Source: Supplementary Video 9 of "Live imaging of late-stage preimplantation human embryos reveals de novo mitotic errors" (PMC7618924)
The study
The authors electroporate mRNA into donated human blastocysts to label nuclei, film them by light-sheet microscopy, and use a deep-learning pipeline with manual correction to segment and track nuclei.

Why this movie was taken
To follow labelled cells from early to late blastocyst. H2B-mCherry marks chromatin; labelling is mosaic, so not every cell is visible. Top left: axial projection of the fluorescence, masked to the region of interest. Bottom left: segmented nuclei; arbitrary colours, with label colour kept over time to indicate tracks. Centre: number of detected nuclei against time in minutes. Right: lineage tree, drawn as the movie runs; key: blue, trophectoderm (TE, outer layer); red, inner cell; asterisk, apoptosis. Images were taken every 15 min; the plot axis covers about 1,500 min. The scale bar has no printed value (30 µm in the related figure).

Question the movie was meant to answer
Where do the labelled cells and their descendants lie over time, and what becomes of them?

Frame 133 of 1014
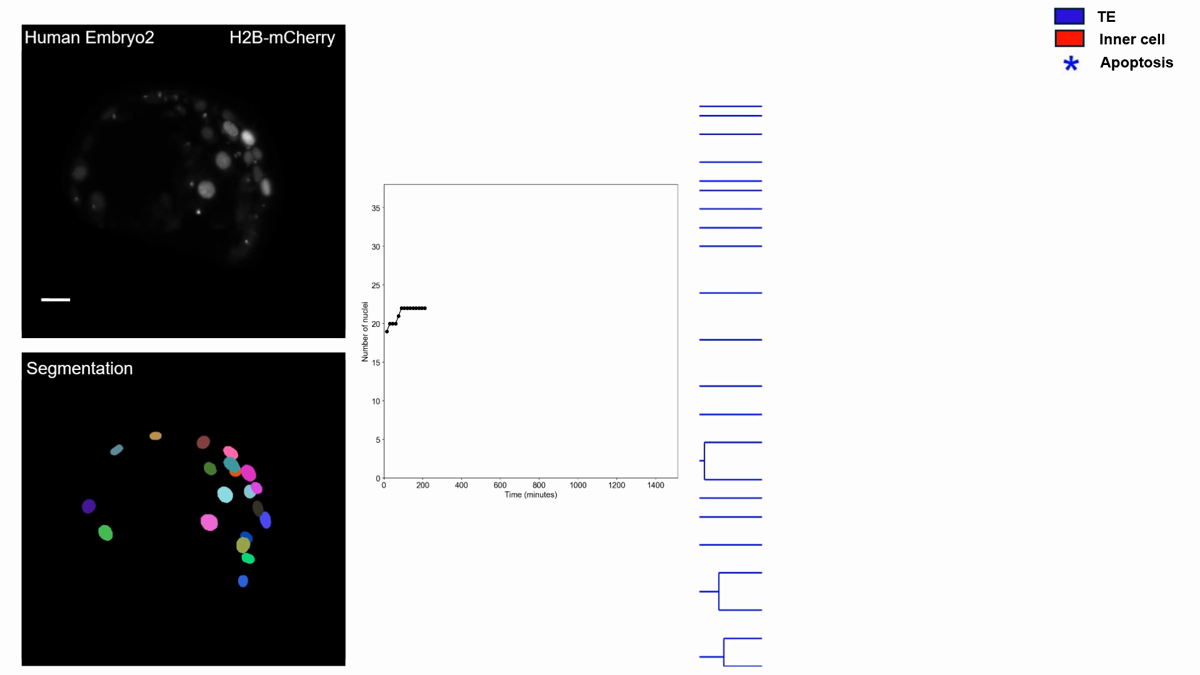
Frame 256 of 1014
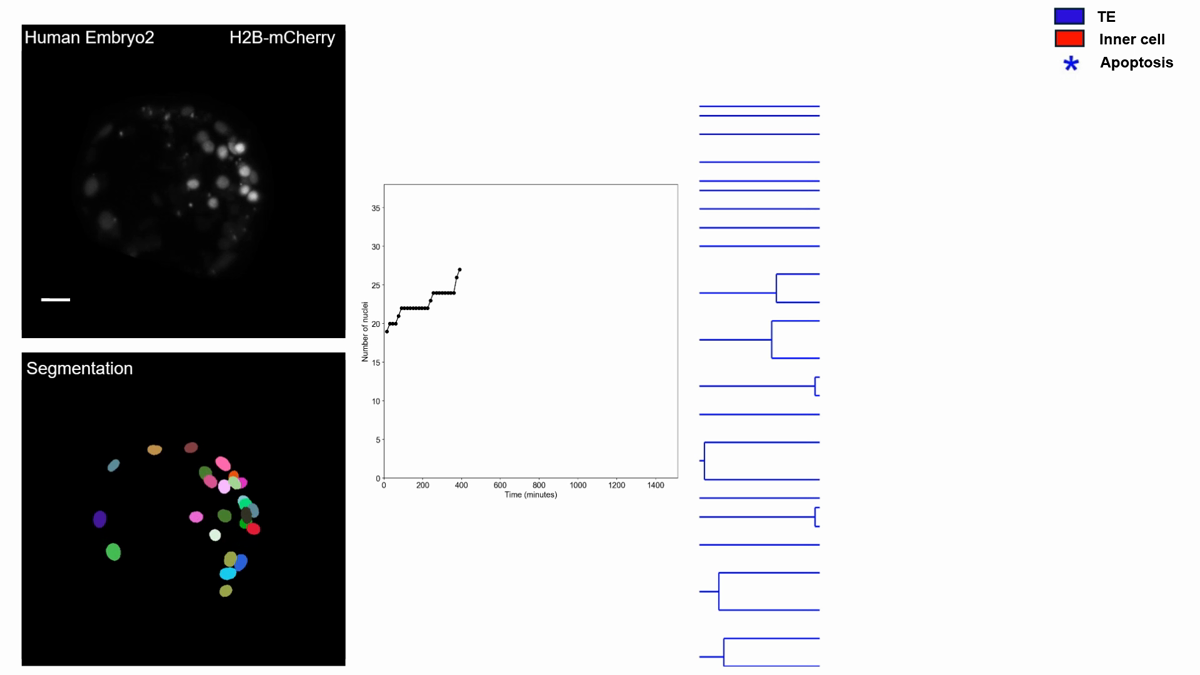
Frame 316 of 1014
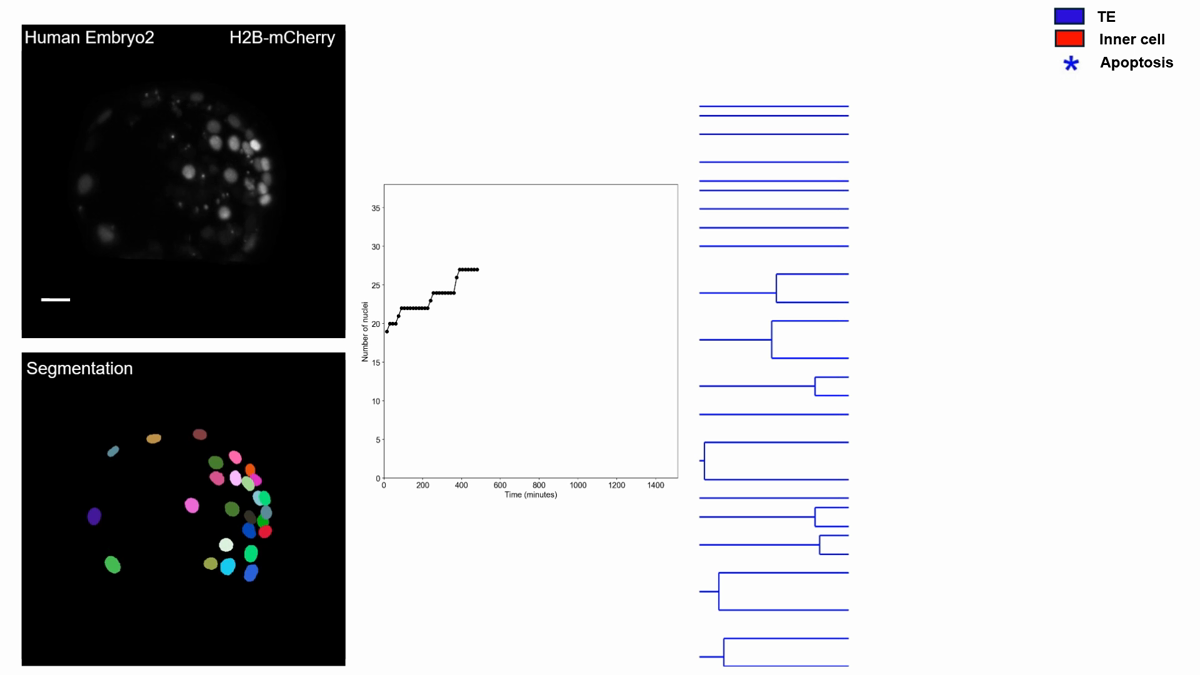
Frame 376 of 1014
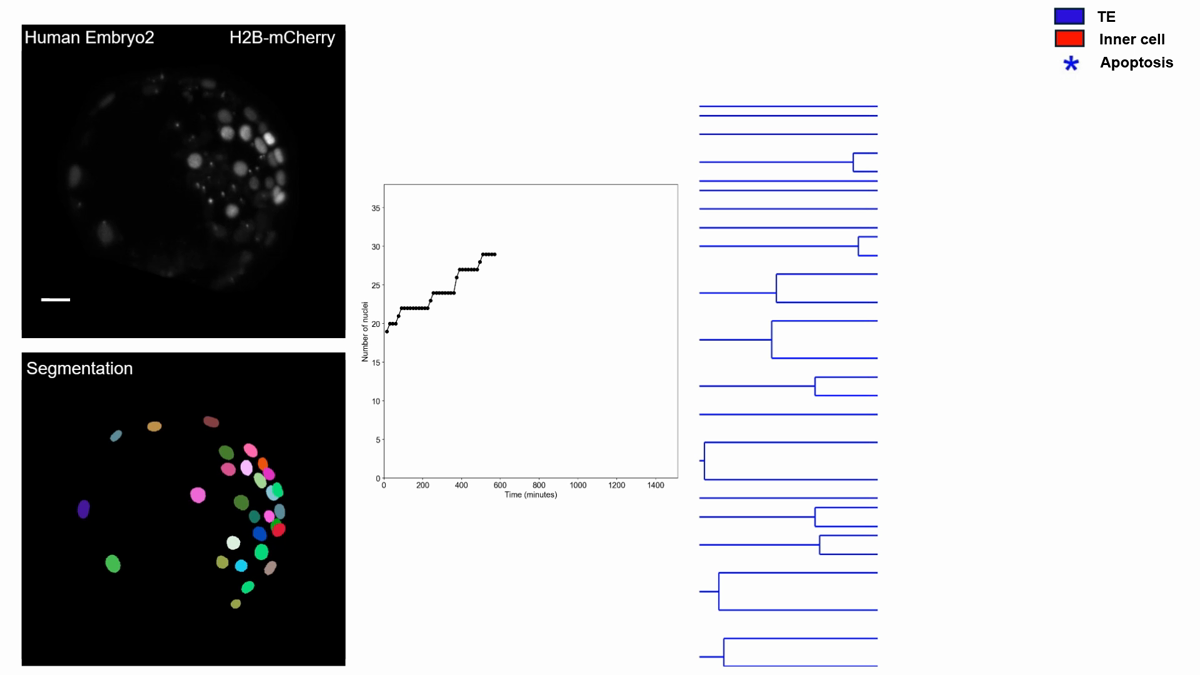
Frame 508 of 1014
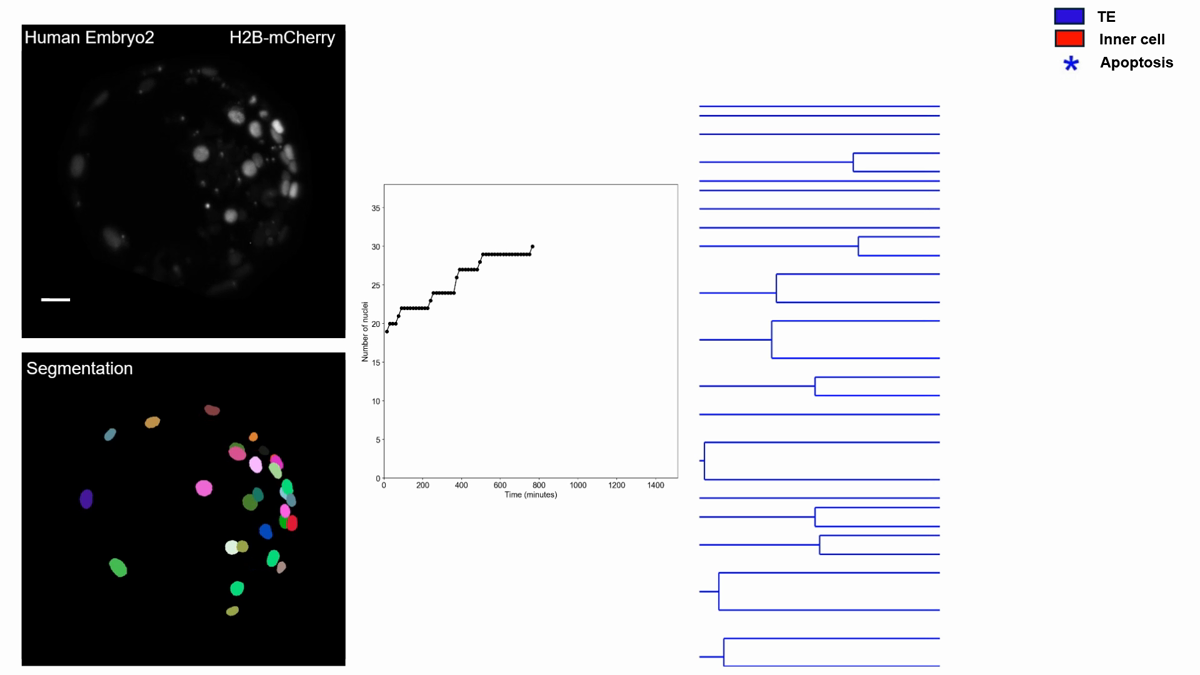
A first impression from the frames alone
Later-born trophectoderm cells cycle more slowly: no second division among ten later-born daughters. Seen in the tree: of six daughters from the first three divisions, five divide again within about 12 to 17 h. Of four born near 240 to 255 min, three divide again, after roughly 16.5 to 19 h. Of ten born near 375 to 510 min, none divides again by the end, although survivors are followed about 16.5 to 18.5 h (one is marked dead at about 15 h). The end of the movie cannot fully explain this, because the earliest cohort had mostly divided within the same age window. The summary reports uneven cycles but not this birth-order trend. Inference: cycles may lengthen as trophectoderm matures, slow lineages may inherit slowness, or damage and collapse may delay mitosis. One early daughter also stays undivided beyond 23 h.

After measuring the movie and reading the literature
Later-born cells dividing slower: one embryo only
In one filmed human embryo, five of six outer cells born in the first 75 minutes divided again while none of ten born later did, but neither of two companion embryos shows a clear trend, and the later cells were filmed only for about one normal cell-cycle length.

Do trophectoderm cells of the human blastocyst take longer to divide when born later? In this embryo the drawn tree says so; in the two companion embryos it does not clearly. The tests that would show a cause (light dose, cell-cycle reporter, DNA content) cannot be run here.

I read the tree back from the pixels: 19 founders, 21 divisions and 5 deaths balance with the 35 plotted nuclei. Of six daughters born by 75 min, five divided again after 12.25-16.5 h. Of four born at 225-240 min, three divided after 16.5-18.75 h. Of ten born at 360-510 min none did; nine were followed 16.5-18.75 h and one died. The gap survives comparison at equal age with birth times shuffled between families (P = 0.004 or lower), but only ten families carry it and the test came after the pattern was seen.

Tracks look sound where checked. Early second divisions show condensed chromatin, plates and separating daughters. One late pair, two of the ten cells, stays as isolated bright nuclei to the end without visible mitosis, and the clear late mitoses are in the tree. The other eight were not verified independently.

The general claim is not established. Neither Video 7 nor Video 8 shows a clear trend. In Video 8 three of eight earliest daughters divided again and four stayed undivided beyond 23 h; in Video 7 a pair born at 435 min divided at 7 and 11 h. The paper's interphase is 18-19 h with a spread near 4 h, so each late cell was more likely than not to be still undivided.

My best explanation, about 50%, is broad cell-to-cell variation seen through a window about one cycle long, with an unusually fast early group here. Several measurements go against it. Under the paper's spread, all ten late cells undivided has P = 0.012 if cells are independent and 0.11 by family; the fast early group has P = 0.004 or 0.013. Pooling three embryos gives P = 0.0013 in the longest window, though 0.08-0.11 in shorter ones. In two of three embryos second divisions become rarer late in filming, which fits maturation or damage, each about 20%. My own earlier idea, family-inherited speed, failed: sisters are no more alike than chance shows. Position is not shown either.

The Fig. 5 legend describes the trees and Fig. 6b plots divisions over time, without a birth-time analysis that I found; no figure could be opened. A practical residue: averages from completed cycles omit slow cells, 13 of 30 daughters born by 510 min in Video 8 being undivided beyond 20 h.

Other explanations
1. True lengthening as TE matures (about 20%). For: graded early-middle-late order here; pooled P = 0.0013 at 18.5 h. Against: 0 of 2 other embryos show a clear trend; a 435-min pair in Video 7 divides at 7 and 11 h.
2. Recording-time effect: light, damage, culture or collapse slows divisions late in filming (about 20%). For: among daughters aged at least 12 h, divisions fall from 4 in 21 cell-hours to 3 in 73.5 here, and from 4 in 25 to 1 in 62 in Video 7, after about 18.75 h; 4 of 5 deaths here come after 20 h; collapses at t63 and t90. Against: Video 8 shows no fall (1 in 64.5, then 4 in 142); 3 of 4 middle-cohort cells divide at 20-22.5 h; at least two early mitoses began before the first collapse. Fast cells dividing first would also lower the late rate. Birth date and recording time cannot be separated.
3. Missed or swapped tracks (about 5%). For: dense right edge, two large jumps. Against: visible mitoses match the tree, counts balance, manual curation.
4. Inherited or regional speed (about 5%): sister test negative, position overlapping.
End-of-movie censoring alone does not explain the within-embryo gap, because it remains at matched age. Length-biased sampling of founders is unlikely: the compared families' first divisions fall within 8.5 h, shorter than any completed cycle in this embryo (inference).

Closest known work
PMC7618924 (source, opened): same embryos; reports human TE interphase of 18-19 h with SD about 4 h. As far as I read, it does not sort by birth time or treat undivided cells. PMC7816124 (opened at passages): mouse peri-implantation; cites an increased polar TE proliferation rate (Copp 1978, 1979); concerns position, another species and stage. Eight searches, read as titles and openings only, showed no paper on second-cycle length against birth time in human TE. What is left as new: a birth-order contrast in one embryo, not clearly replicated.

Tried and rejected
Family-inherited speed: sister test negative. Position confound: not shown, overlapping positions. Tree artefact: counts balance, checked mitoses real. Censoring alone: gap remains at common age. Complete late halt: three divisions at t81-90. Collapse-made false divisions: condensed chromatin and plates visible where checked. Repeated time points: sampled successive panels all differ. First parser failed on unbalanced families, corrected. Colour linking is ambiguous for similar colours and was trusted only for isolated nuclei.

